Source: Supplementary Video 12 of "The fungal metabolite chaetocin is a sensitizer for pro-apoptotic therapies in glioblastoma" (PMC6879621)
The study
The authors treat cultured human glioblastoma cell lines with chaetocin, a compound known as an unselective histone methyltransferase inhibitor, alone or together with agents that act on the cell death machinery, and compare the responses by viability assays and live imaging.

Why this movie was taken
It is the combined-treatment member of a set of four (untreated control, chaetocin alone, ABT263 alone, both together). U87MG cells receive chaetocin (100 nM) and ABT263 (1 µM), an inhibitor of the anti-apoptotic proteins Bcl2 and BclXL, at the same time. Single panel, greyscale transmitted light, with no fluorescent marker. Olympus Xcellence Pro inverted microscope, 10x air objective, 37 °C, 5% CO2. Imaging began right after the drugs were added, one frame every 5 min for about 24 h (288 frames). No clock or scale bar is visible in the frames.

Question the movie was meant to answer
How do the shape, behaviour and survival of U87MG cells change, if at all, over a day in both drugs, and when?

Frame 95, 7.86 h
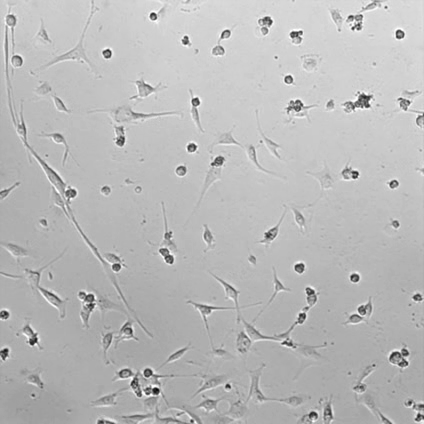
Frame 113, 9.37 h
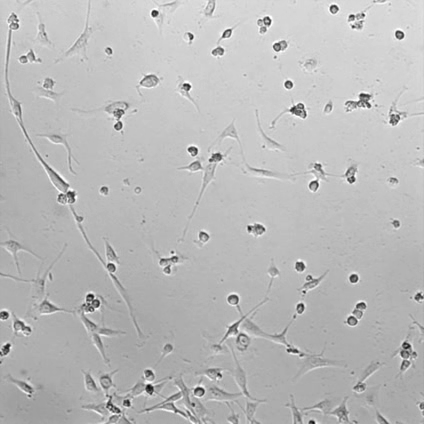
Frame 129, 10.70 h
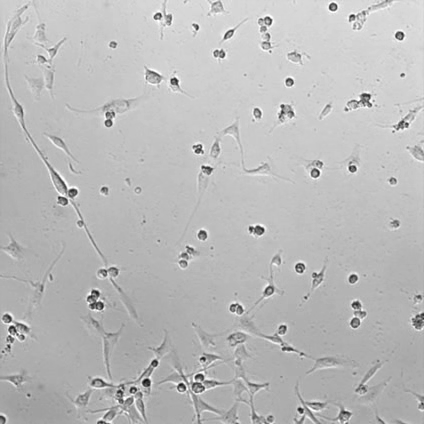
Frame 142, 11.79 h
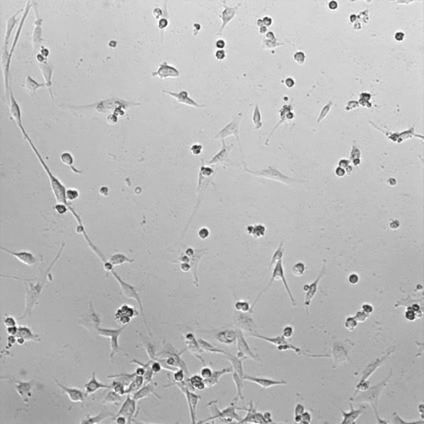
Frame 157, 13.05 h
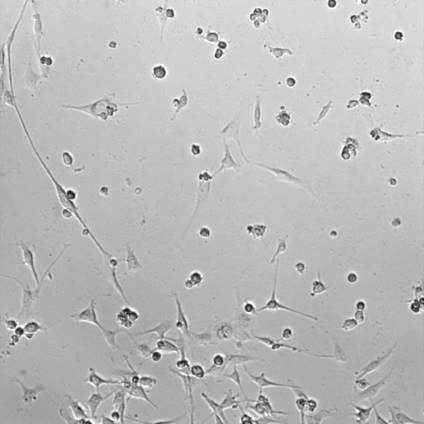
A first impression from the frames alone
Scattered compact bodies are gathered into grape-like heaps by motile cells, then pulled apart. Seen: compact bodies that are mostly single or in small groups at 5-8 h become a rosette by about 12-13 h and a column of well over ten bodies by 20.5-21.9 h. The heap shifts as living cells grow from it, and by 22.6 h it is two heaps, each attached to spread cells. Isolated corpses away from living cells barely move. Inference: sticky corpses are collected by migrating survivors. The notes describe individual carrying, but not this field-scale sorting. It could concentrate dying cells and their signals locally, and it biases corpse counts.

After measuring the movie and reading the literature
Living tumour cells drag corpses into heaps
In one day-long film of glioblastoma cells dying in two drugs, round dying bodies touched by surviving cells were drawn together into small heaps, one of well over ten bodies that later split in two, while bodies lying alone hardly moved.

Why the bodies move together is untested: without inert beads, annexin V block or a death marker, sticking cannot be told from simple sweeping. What can be seen is the movement itself.

In this field of U87MG cells dying in chaetocin plus ABT263, three round bodies spread over about 75 µm are drawn into one group at 5-8 h while spread cells touch them. By 12 h this is a rosette, which rests until cells carrying other bodies reach it. At 20-22 h two groups are drawn into a column of about 15-18 bodies, which divides within minutes into two heaps, each still on spread cells. The first reader's description holds.

Of 1498 separated pairs, 16 later touched. Looking at each, 9 are independent meetings of compact bodies, and a spread cell touches a body in all 9. Bodies in busy surroundings move about 7 px/h against 1.4 in quiet ones, ruling out flow. The share of bodies in clusters of three or more rises from 0.08 to about 0.3, and outside the focal area to 0.2-0.3. Bodies are more clustered than where first detected, and than a random-direction null at 8 of 8 times. Deaths in place also add bodies: one neighbour rounds up beside the rosette and joins it.

Several results limit this. Meetings are rare, and rarer in the chaetocin plus WEHI539 film: 3 of 1004, with one of two independent events showing no obvious spread cell. The random-direction null is also weakly exceeded at 3 of 8 times in chaetocin alone, and largest-cluster size exceeds it at only 2 of 8 times with WEHI539. ABT263 alone shows late heaps too, with about 4 of 11 joins being corpses, so the drug pair is not special. Control and chaetocin alone show no rise. One field per condition supports no drug comparison. "Field-scale sorting" is too strong for what is local, modest and reversible.

The source paper counts dead and live cells and shows end stills with small heaps in Fig. 3g, but does not mention gathering in the parts read. Astrocytes dragging dead cells into groups and engulfing them are published (PMC3312890). What remains is that motile tumour cells do something similar, with merging and splitting heaps and no engulfment shown. I judge it a real but modest new case of a known behaviour, useful mainly as a caution about counting corpses.

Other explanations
1. Death in place within groups. Contributes; about 20% as main cause. For: at f186-192 a spindle cell by the rosette rounds up and joins it; 8 of 11 tracks present in the column at f251 had net moves of 15 px or less, partly track fragmentation. Against: whole groups visibly converge; birth positions are less clustered.

2. One cell breaking into several bodies. About 10% as main cause, likely for part of the rosette. Cannot join groups tens of pixels apart.

3. Sweeping of inert objects, no specific stickiness. Not excluded. It is a version of transport, and nothing here separates it from recognition.

4. Living cells aggregating with corpses aboard. Not separated from the main explanation; survivors also gather in the lower field.

5. Drift, flow or chance density. Rejected: isolated bodies move about 1.4 px/h; random placement gives 1.3 vs 3.2.

6. Detector picking up rounded living cells. Real: 3 of 16 joining pairs in main and about half of those in ABT263 alone. Does not explain the focal heap seen by eye.

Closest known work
Nearest: PMC3312890 (opened by keyword passages). Astrocytes in injured cultures adhere to dead cells with their processes, drag them in, gather them in groups and engulf them, seen by time-lapse. Same: living glial-lineage cells, not professional phagocytes, gather corpses in vitro. Left as new: motile glioblastoma cells under drug, heaps that merge and divide, no engulfment shown.

PMC3422298 (opened by passages): migration and contact lifetime set aggregation of living epithelial cells; not corpses.

PMC6695441 (abstract only): normal and cancer cells as non-professional phagocytes; uptake, not transport.

PMC9378696 (abstract only): swimming algae moving passive particles; not cell culture.

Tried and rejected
- Random-position null alone: deaths in groups also beat it; birth-position and random-direction nulls added.
- Nearest-neighbour ratio: falls only to about 0.7-0.8 late.
- Drift or flow: rejected.
- "Sixteen joining pairs" as evidence: cut to 9 independent corpse events after looking at each.
- "Absent in chaetocin alone": narrowed, since the null is exceeded weakly at 3 of 8 points there, though 0 of 2 joins are corpses.
- Chaetocin+TRAIL as a no-survivor control: frame correlation rises from about 0.3 to 0.8 as cells die, but contrast and death timing confound it; cluster counts were not run.
- Drug-pair specificity: rejected, ABT263 alone also shows late heaps.
- My plot title "ABT" in a check (other2) is chaetocin alone; ABT263 alone is other3.

